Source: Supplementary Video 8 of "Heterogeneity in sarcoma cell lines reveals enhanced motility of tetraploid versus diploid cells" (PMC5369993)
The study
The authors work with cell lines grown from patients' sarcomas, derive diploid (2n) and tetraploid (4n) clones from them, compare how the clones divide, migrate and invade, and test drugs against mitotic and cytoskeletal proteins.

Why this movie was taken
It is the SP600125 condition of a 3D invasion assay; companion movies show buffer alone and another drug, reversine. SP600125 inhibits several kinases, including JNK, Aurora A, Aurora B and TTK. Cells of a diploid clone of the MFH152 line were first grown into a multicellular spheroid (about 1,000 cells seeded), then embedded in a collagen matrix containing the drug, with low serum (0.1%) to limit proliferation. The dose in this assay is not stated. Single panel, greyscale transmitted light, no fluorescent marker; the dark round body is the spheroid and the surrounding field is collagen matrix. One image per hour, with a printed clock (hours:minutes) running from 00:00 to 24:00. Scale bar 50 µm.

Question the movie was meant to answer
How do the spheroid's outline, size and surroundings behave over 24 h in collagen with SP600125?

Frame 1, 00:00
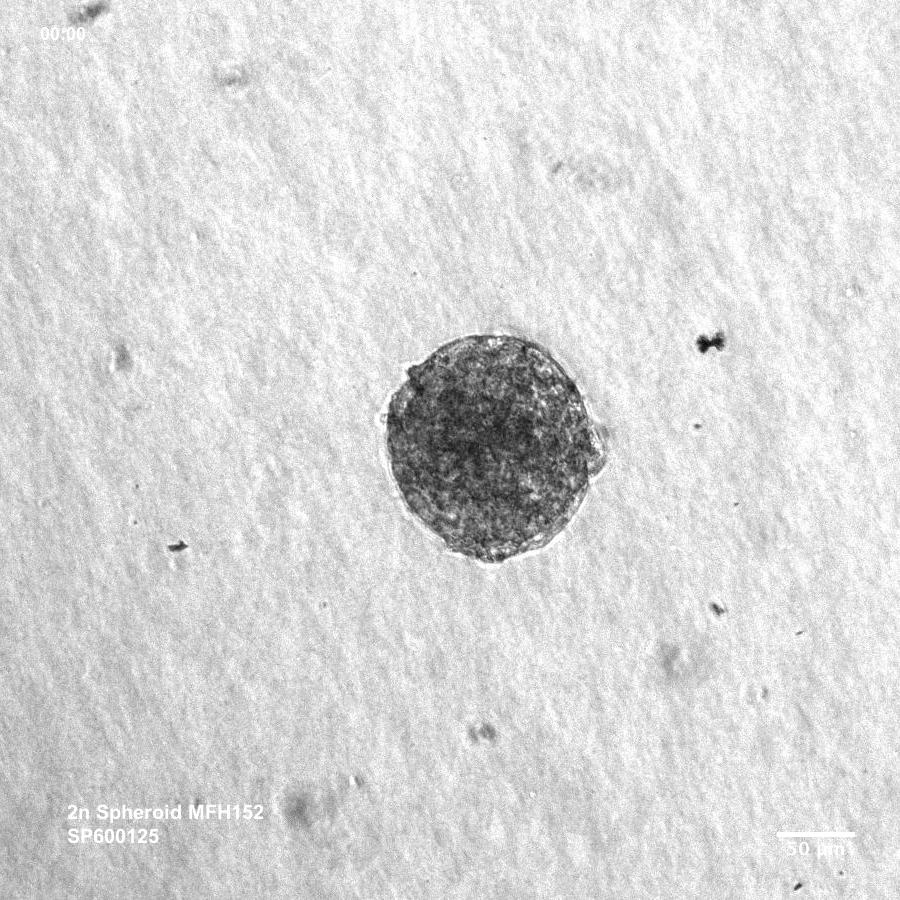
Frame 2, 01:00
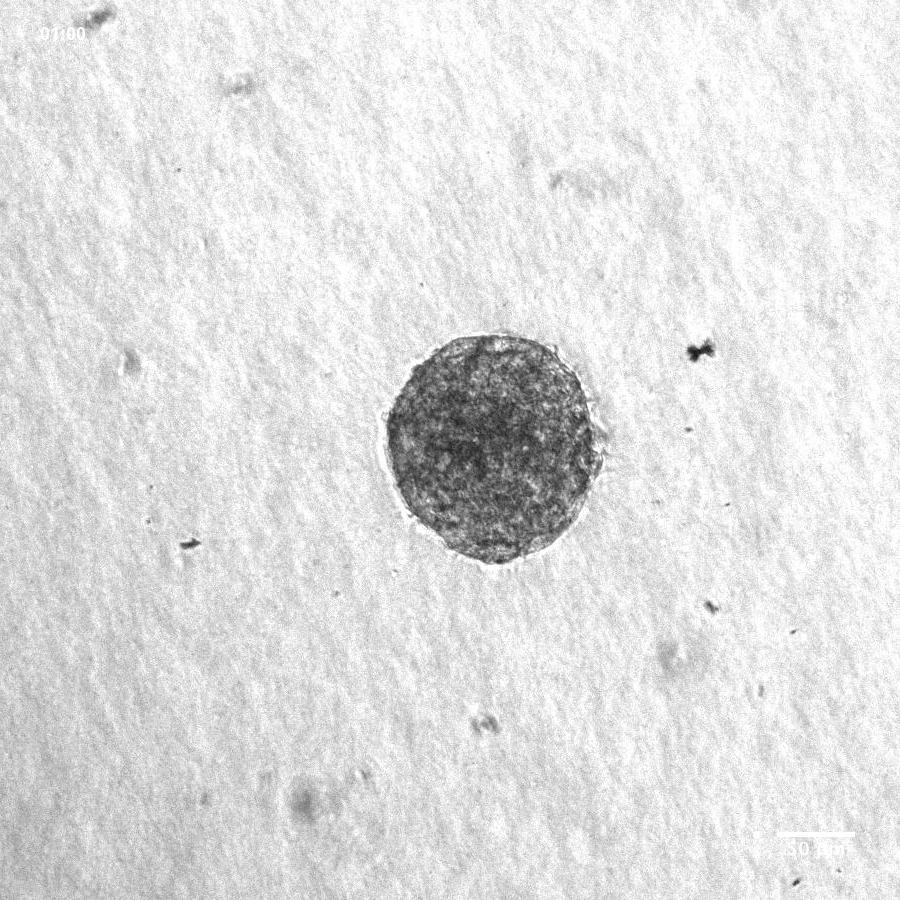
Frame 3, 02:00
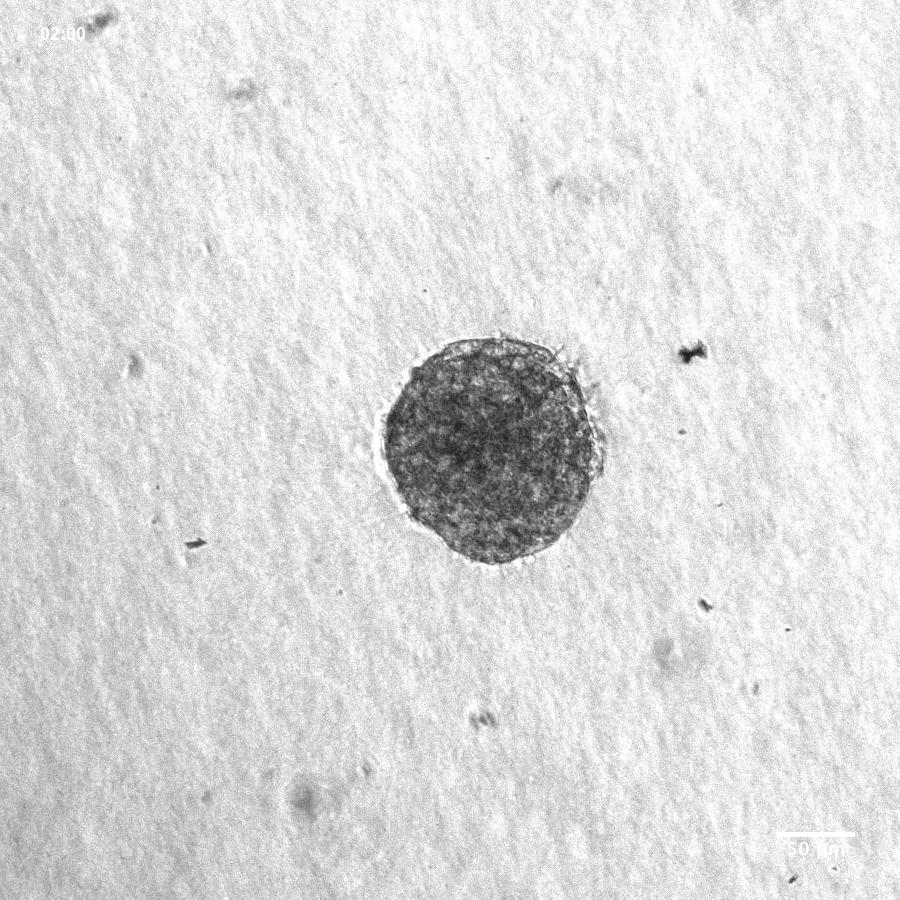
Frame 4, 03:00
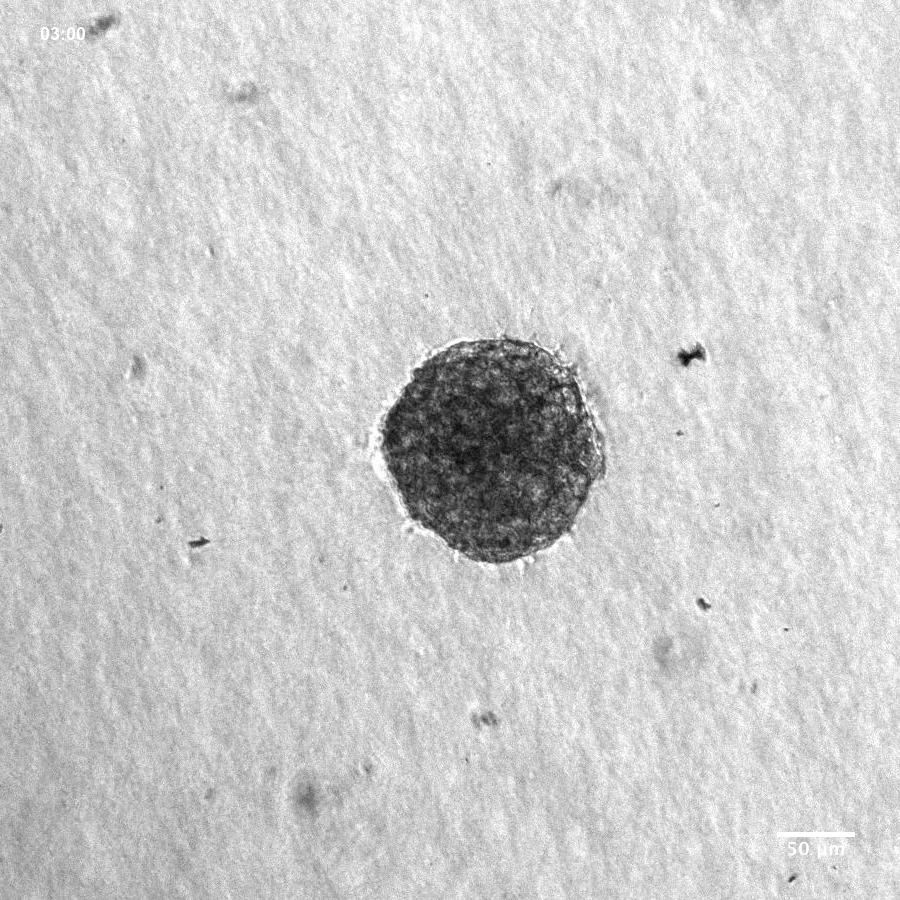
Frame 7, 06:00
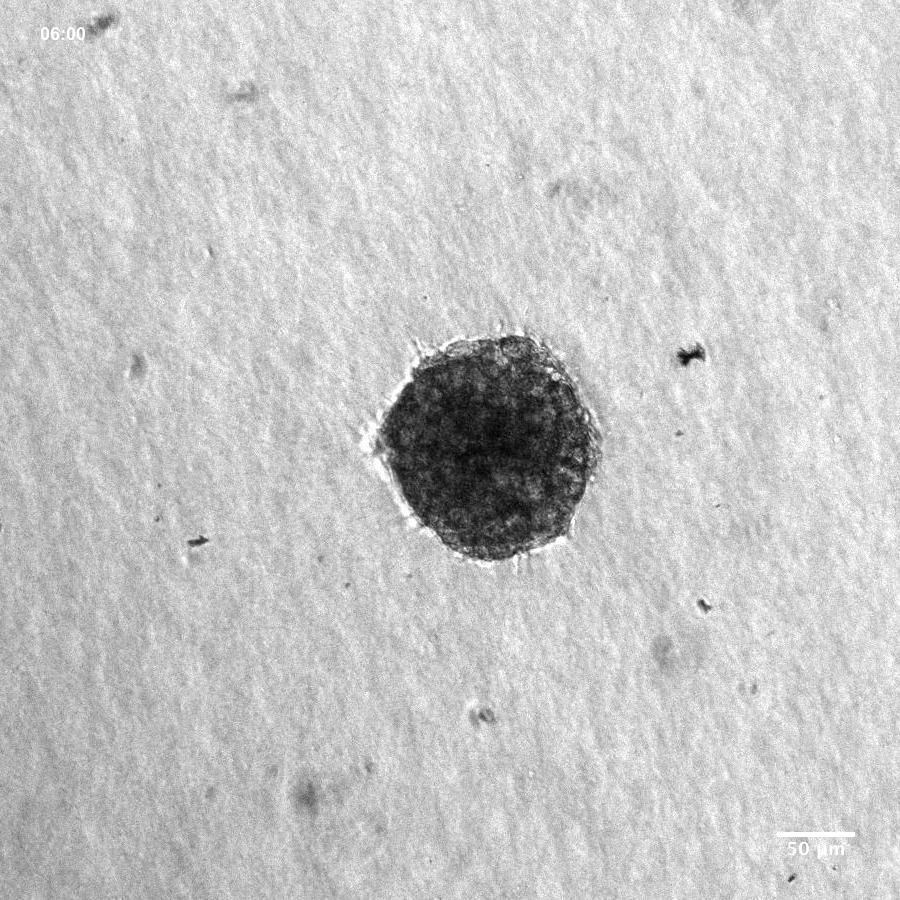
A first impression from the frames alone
Visible protrusions and gel pulling are out of step: most pulling precedes most spikes, and recoil starts while spikes remain. Seen: the fastest convergence was in the first hour, when spikes were mainly at the former cap and the rest of the rim was nearly smooth. Spikes were most widespread at 03:00-06:00, when the gel was nearly still, and the gel had begun to recoil by 06:00, before most spikes were lost at about 08:00. Inference: the visible spikes do not set the net pull. The early force may come from short adhesions or cortical tension too fine to resolve, and later spikes may be cells or fibres held taut under static load. Loss of contractility before loss of protrusion would point to myosin or adhesion strength failing first, but passive early gel settling could also create this order.

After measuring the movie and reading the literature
Spheroid pulls gel before its spikes peak
In one sarcoma spheroid held in collagen with the kinase inhibitor SP600125, the surrounding gel was drawn in fastest before the surface spikes were at their most obvious, and it began to slip back while the spikes were still there; what makes the pull or ends it was not tested.

What cannot be tested comes first. There is one SP600125 movie, imaged hourly, with no marker for actin, myosin or adhesion and no dose. The order of events can be checked; the cause cannot.

A spheroid in collagen grips the fibres and draws them in, so the gel reports its pull. Patch tracking shows the gel converging at 8.1, 4.8, 2.5 and 0.8 px/h, standing still at 4-5 h, and moving outward from the 5-6 h interval, to recover 59% of a 16 px pull by 24 h. Convergence at 0-2 h and recoil at 5-7 h are present in 8 of 8 sectors. Rim streaks rise later: by 2 h, 80% of the pull is done but only 31-62% of the streak rise, across 9 of 9 filter settings. At 6 h, with the gel recoiling, streaks are still at 0.97-1.04 of peak. They dip at 7 h but partly rebound at 8 h in 6 of 9 settings, so the time of spike loss is loose. The first reader's observation therefore stands, for one spheroid.

'Out of step' needs care. Gel velocity is a rate and spike number a state; a held force on an elastic gel gives no motion. Over 0-9 h streaks follow accumulated displacement (rho 0.81-0.98) and not velocity, as in buffer (0.90-0.96). But the series are short and smooth, and the relation fails over 10-24 h (-0.77 to -0.89) and in reversine (-0.42 to -0.99), where the index picks up a ragged or bumpy rim. It shows that the load can explain the early timing, not that spikes carry the load. A sector test of spikes against local pull was inconclusive.

The first hour may include passive gel motion: displacement grows with distance, unlike later pull and recoil. Reversine gel hardly moved far away, so settling is not general in this assay. Early frames are also brighter and partly clipped.

In reversine a slight pull came hours before visible spikes; in buffer, protrusions were present from the start and gel speed peaked afterwards. Neither shows sustained recoil. During recoil the SP600125 rim shrank, which leans weakly to lost grip.

The paper shows only blocked invasion, and its 6-hourly stills skip the loading phase. Fibroblasts already show most matrix movement in the first 2 h, while protrusions lengthen and force rises to about 6 h, and fibrosarcoma spheroids pull before invading. What is left is a delayed recoil in one drugged spheroid: a new case of a known kind.

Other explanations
1) Passive settling or poroelastic flow adds to hour 1. For: displacement grows with distance, unlike later hours; the rim expands 106.8 to 109 px while gel moves in, a pattern PMC11069407 models by cell-matrix pull at low surface tension. Against: reversine gel moves no more than about 0.1 px/h at r>=300, although its delay after embedding is unknown. Contributes: 0.35; explains all of the pull: 0.1.
2) The reader's reading: visible spikes do not set the net pull; force fails before protrusion. For: pull comes from 8/8 sectors when spikes are mainly by the cap, and recoil is 8/8 sectors with the index at 0.97-1.04 of peak. Against: in hour 1, sectors with more streaks tended to be pulled more (rho 0.62, n=8, not significant); 1-2 h gives -0.50, so the local test decides nothing. The 5-6 h recoil is only about 3% of the pull. Likelihood 0.3. Myosin versus adhesion is not tested.
3) Early spikes hidden by brightness, clipping or focal plane. For: checks. Against: the order survives a common clip in 9/9 settings, but clipping cannot restore lost detail. Creates the whole early lag: 0.2.
4) Drug toxicity weakening cells from 5 h. Table 2 gives diploid death ratios of 0.12, 0.19 and 0.21 at 0.1, 1 and 10 µM, so low but not nil; not tested in spheroids. 0.2.
5) Zoom or drift: below 0.03.

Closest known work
Nearest, PMC2764386 (opened): fibroblasts in collagen; net matrix displacement is greater in the first 2 h than at 6-8 h, while protrusions lengthen to about 6 h and force rises to a plateau. Same order; single cells, no drug, no recoil.
PMC4791242 (opened): fibrosarcoma spheroids pull collagen about 68 µm within 7 h, before invasion; cut by Y-27632, blebbistatin or beta1-integrin depletion. Same early pull; no spike timing or recoil in the passages read.
PMC11069407 (opened): glioblastoma spheroids; gel contracts even when the spheroid expands. No reversal in what was read.
PMC7192581 (opened): mostly monotonic inward fields, with minutes-long relaxing twitches in one primary cell type.
PMC13768457 (opened): matrix moves earlier where protrusions appear earlier, which favours coupling and differs from the order here.
What is left as new: only the hours-long recoil from 5 h under SP600125 with spikes still present, in 1 spheroid; searches showed no direct match.

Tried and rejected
A check gave no output and was rewritten. Peak counting rejected (the bumpy reversine rim scores as high). Rim-texture SD agrees on a 4-6 h peak but rises late with raggedness. Zoom and drift rejected. Passive settling as sole cause rejected by reversal and reversine. Buffer 0-1 h discarded (focus jump). 'Spikes track load' as a general rule: rejected, as it fails over 10-24 h and in reversine; kept only for 0-9 h. Sector-by-sector spike versus pull: crashed in a check, rerun in a check, inconclusive (rho 0.62, -0.50, 0.36; the 0-4 h match is poor, NCC 0.43). My earlier statement that spikes had clearly fallen by 7 h is weakened by the 8 h rebound.

